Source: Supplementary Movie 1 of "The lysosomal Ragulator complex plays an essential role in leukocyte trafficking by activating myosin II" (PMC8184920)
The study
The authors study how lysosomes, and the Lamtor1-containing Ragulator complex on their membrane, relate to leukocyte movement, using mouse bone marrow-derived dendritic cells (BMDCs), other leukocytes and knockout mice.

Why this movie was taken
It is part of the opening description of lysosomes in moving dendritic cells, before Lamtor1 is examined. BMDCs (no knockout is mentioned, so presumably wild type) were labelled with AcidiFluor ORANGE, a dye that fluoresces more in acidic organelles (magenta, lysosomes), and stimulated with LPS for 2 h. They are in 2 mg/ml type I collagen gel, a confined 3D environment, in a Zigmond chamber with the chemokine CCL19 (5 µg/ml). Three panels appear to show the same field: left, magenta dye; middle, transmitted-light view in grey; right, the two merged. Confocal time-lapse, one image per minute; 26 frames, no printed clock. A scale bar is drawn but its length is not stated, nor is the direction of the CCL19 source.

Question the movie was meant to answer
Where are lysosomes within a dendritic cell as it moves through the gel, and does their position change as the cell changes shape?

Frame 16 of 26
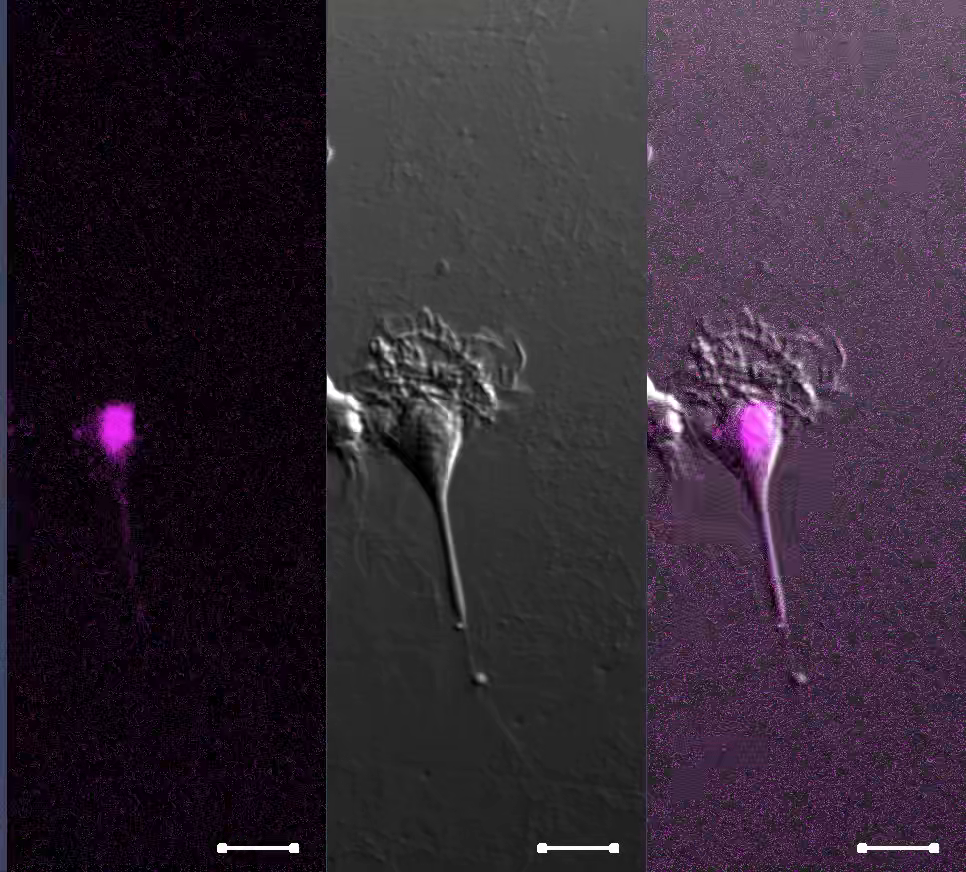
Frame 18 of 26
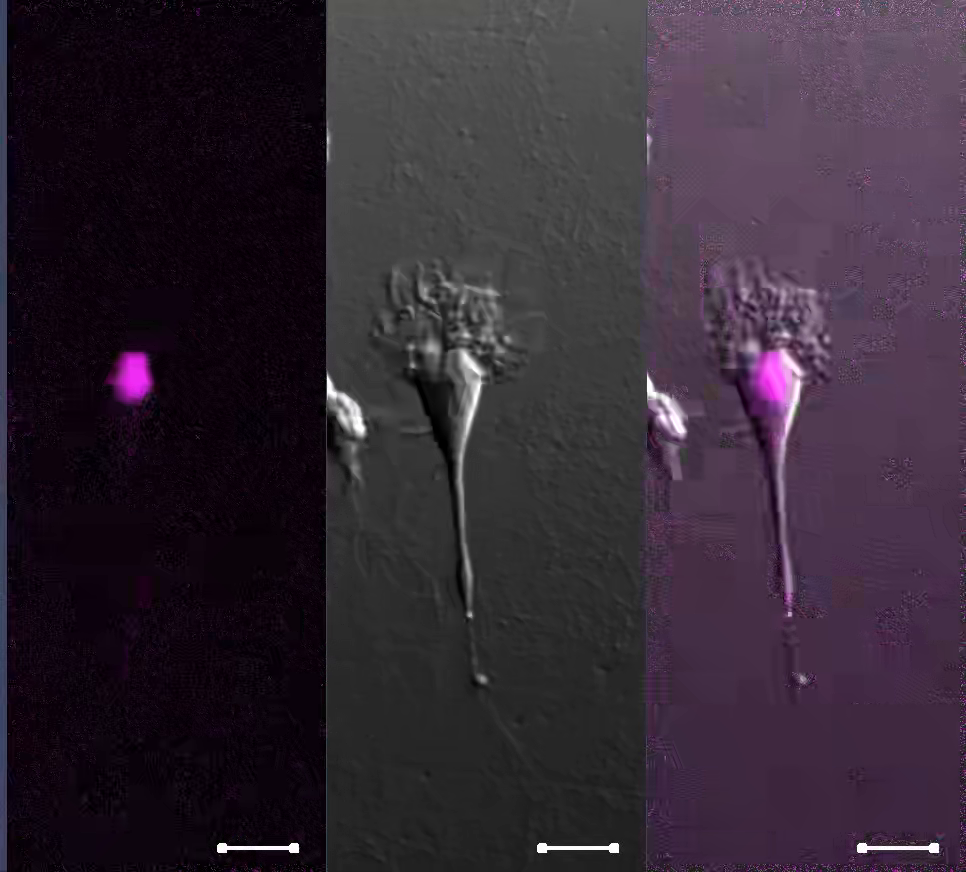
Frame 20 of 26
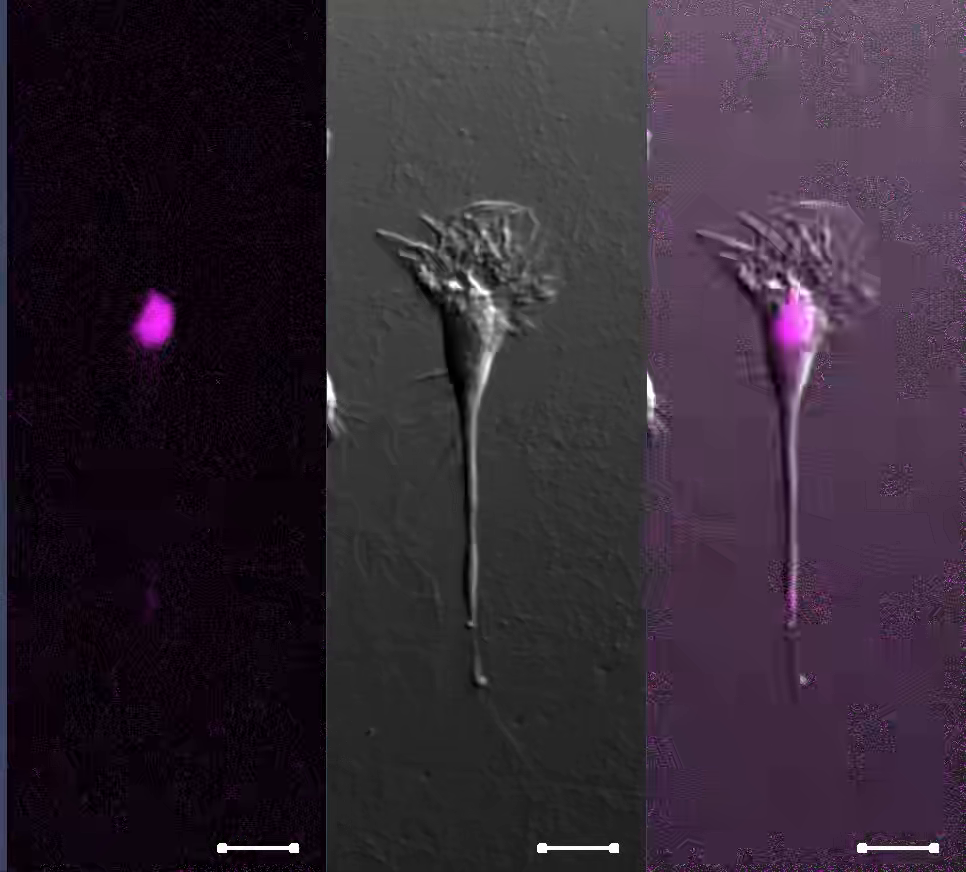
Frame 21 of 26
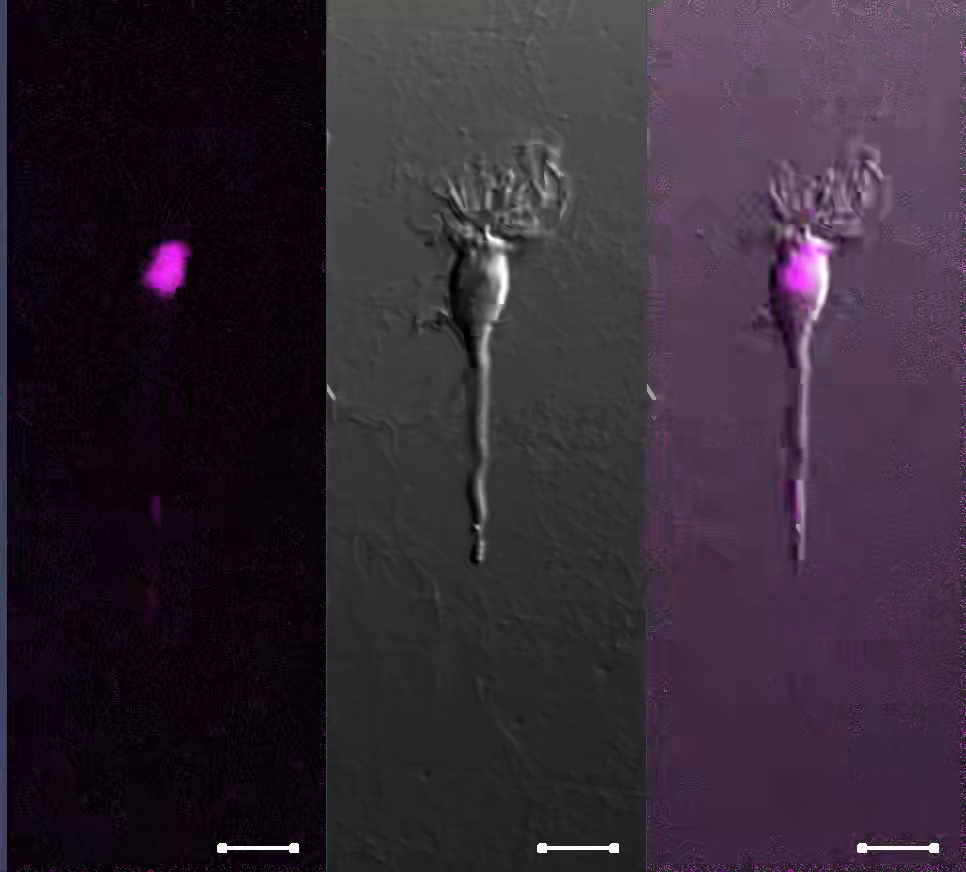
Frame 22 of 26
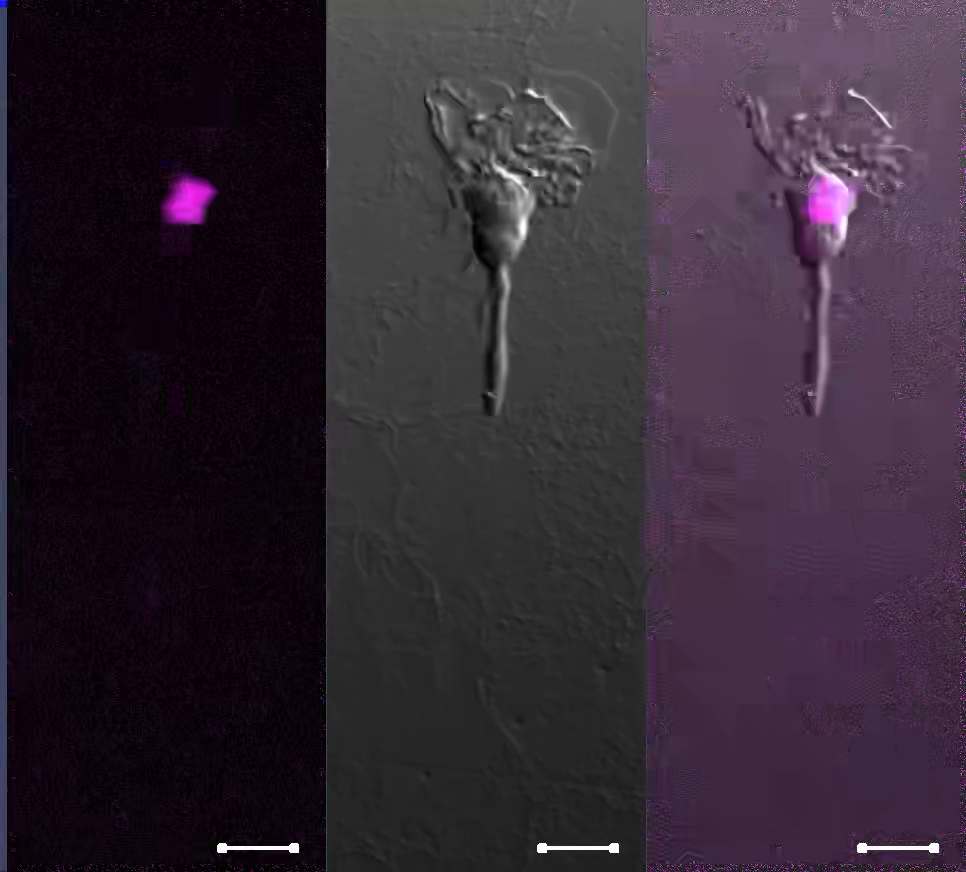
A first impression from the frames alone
A separate acidic patch sits at the far tail end before the tail detaches and then rides forward with it. Seen: while the main cluster stays far ahead in the body, a small AcidiFluor patch is visible next to the bead in frames 18-20. The knob comes free between frames 20 and 21. The patch moves forward with the tail at frame 21, and a faint spot may remain at the tip in frame 23. Known: lysosomal calcium release and lysosome-anchored signalling can regulate myosin II at the rear of leukocytes. Inference: a minor rear pool, rather than the main cluster, could be the one positioned to promote local contraction or detachment. The patch could also be passive organelles trapped where the tube narrows. The background asks only about lysosome position in general, so this two-pool arrangement is worth testing.

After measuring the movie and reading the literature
Acidic patch at cell's tail, already arrowed
In one crawling immune cell, a faint patch of acid-sensitive dye near the end of the tail moves forward when the tail lets go, but the paper already marks this patch with an arrow and the movie cannot show that it causes the release.

The causal idea could not be tested: there is one cell, one release, one-minute sampling, and no myosin, calcium or membrane marker. What follows is about where the dye is.

A dendritic cell crawling through collagen draws out a long tail held by a small end knob. Most acidic organelles travel as one bright cluster in the body. In frames 18-21 a second, faint patch sits near the tail end. In all four frames it exceeds the strongest of six parallel control lines, 2.6 to 7.6-fold in the dye panel, and also in the merged panel. The tail between the two pools is almost dark.

When the knob comes free between frames 20 and 21, the patch moves 94-98 px and the tail bead 96 px, against 53 px for the main cluster. In the merged panel the old site falls to background at the same step, so this is not a stale compressed image. Beyond this step the record is poor: frame 22 is not confirmed in the merged panel, spots are block-shaped, and in frames 22-23 the patch no longer keeps its distance from the bead. Co-movement is thus shown for one interval.

Three facts weaken the trigger idea. Dye lined the tail from about frame 8, so nothing arrives just before release. The patch lies about 80 px ahead of the knob that holds on, with a dye-poor thread between. And in the source paper, lysosomes remain peripheral in Lamtor1-knockout cells whose uropods are mostly immotile (Fig. 2f, h), so position alone does not suffice. None of this excludes a contribution from rear lysosomes. Organelles stranded where the tail narrows is my preferred, inferred reading. A defocus in frames 13-15 followed by a sharp refocus may explain part of the streak's fading, although the streak is also visible in better-focused frames 9-11. Tail-end autofluorescence is not excluded.

Neither of the two other movies opened has a dye channel.

The source paper already reports the arrangement. Fig. 1a arrows the tail streak and, at 0:23, the isolated spot matching frame 21. The text places lysosomes in both body and rear during contraction, and the Fig. 10 model draws them in the uropod. Later papers quantified tail lysosomes in dendritic cells or linked lysosomal calcium to rear myosin. What remains is a one-cell, one-interval measurement of co-movement. The finding is confirmed, ordinary and already in the paper.

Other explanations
1. Rear pool triggers contraction or release. FOR: the paper finds Lamtor1 with phosphorylated myosin light chain in tails (Fig. 1e) and slow, often immotile uropods without Lamtor1 (Fig. 2d, f). AGAINST: rear dye precedes release by about ten frames or more; the patch is about 80 px from the end knob; Fig. 2h shows LAMP1 lysosomes still peripheral in Lamtor1 knockout cells, so lysosome position alone is not sufficient. Untested here; about 6% that this patch triggered this release. 
2. Compression artefact. FOR: block-shaped spots, residue at row 605 in frame 21. AGAINST: merge panel clears at the old site and the printed still shows one spot. About 3% for frames 18-21; likely for frame 22.
3. Autofluorescent debris or local volume at the tail end. FOR: DIC bulge ahead of the bead; width-dye correlation 0.60, 0.58 and 0.53 in frames 18, 22 and 23. AGAINST: -0.25, -0.15 and -0.10 in frames 19-21. About 10%; no unlabelled control exists.
4. Focus change turning a streak into a patch. FOR: local DIC sharpness falls to 0.060 in frame 15 and jumps to 0.155 in frame 16, as tail dye falls (42.1 to 15.0 in the fixed window). AGAINST: the streak is also present in frames 9-11 at sharpness 0.114-0.123, like frames 18-21 at 0.111-0.130. May explain part of the fading, about 15%.

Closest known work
PMC8184920 (source, opened) is nearest: same cell, same spot, arrowed. Left as new: only the measured co-movement of spot and bead over one interval in one cell, a minor detail. PMC12152492 (opened, passages): LysoTracker BMDCs in collagen with CCL19 at one-minute intervals, tail/body lysosome area with and without a TRPML1 inhibitor, N = 8; no release timing in passages read. PMC8487646 (opened, passages): Rab7b links TRPML1 to myosin II at the DC rear. PMC13503823 (opened, passages): endo-lysosomes accumulate at the T-cell uropod under CCL19 and support myosin IIA. PMC4221698 (abstract only, search): Rab27a-dependent granule exocytosis and neutrophil uropod release. Bretou 2017 and Colvin 2010 met only as citations.

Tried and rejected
Patch arriving just before release: rejected, tail dye from about frame 8. Deposit left on the gel at row 605 in frame 21: likely codec residue, since the merge panel is at control level there (6.0) and dye fades 10.9, 8.7, 3.6, 1.9 over frames 21-24. Thickness alone: width-dye correlation inconsistent (0.60, -0.25, -0.15, -0.10, 0.58, 0.53 for frames 18-23). Whole-image sharpness was uninformative; replaced by local sharpness, which confirmed defocus in frames 13-15. Patch brightening from 20 to 37 at frame 21 not interpreted: merge stays flat at 42. Tail totals in frames 17-21 not interpreted: their controls are strongly negative. Neighbour cell: not assessable. Movies 4 and 5: no dye.

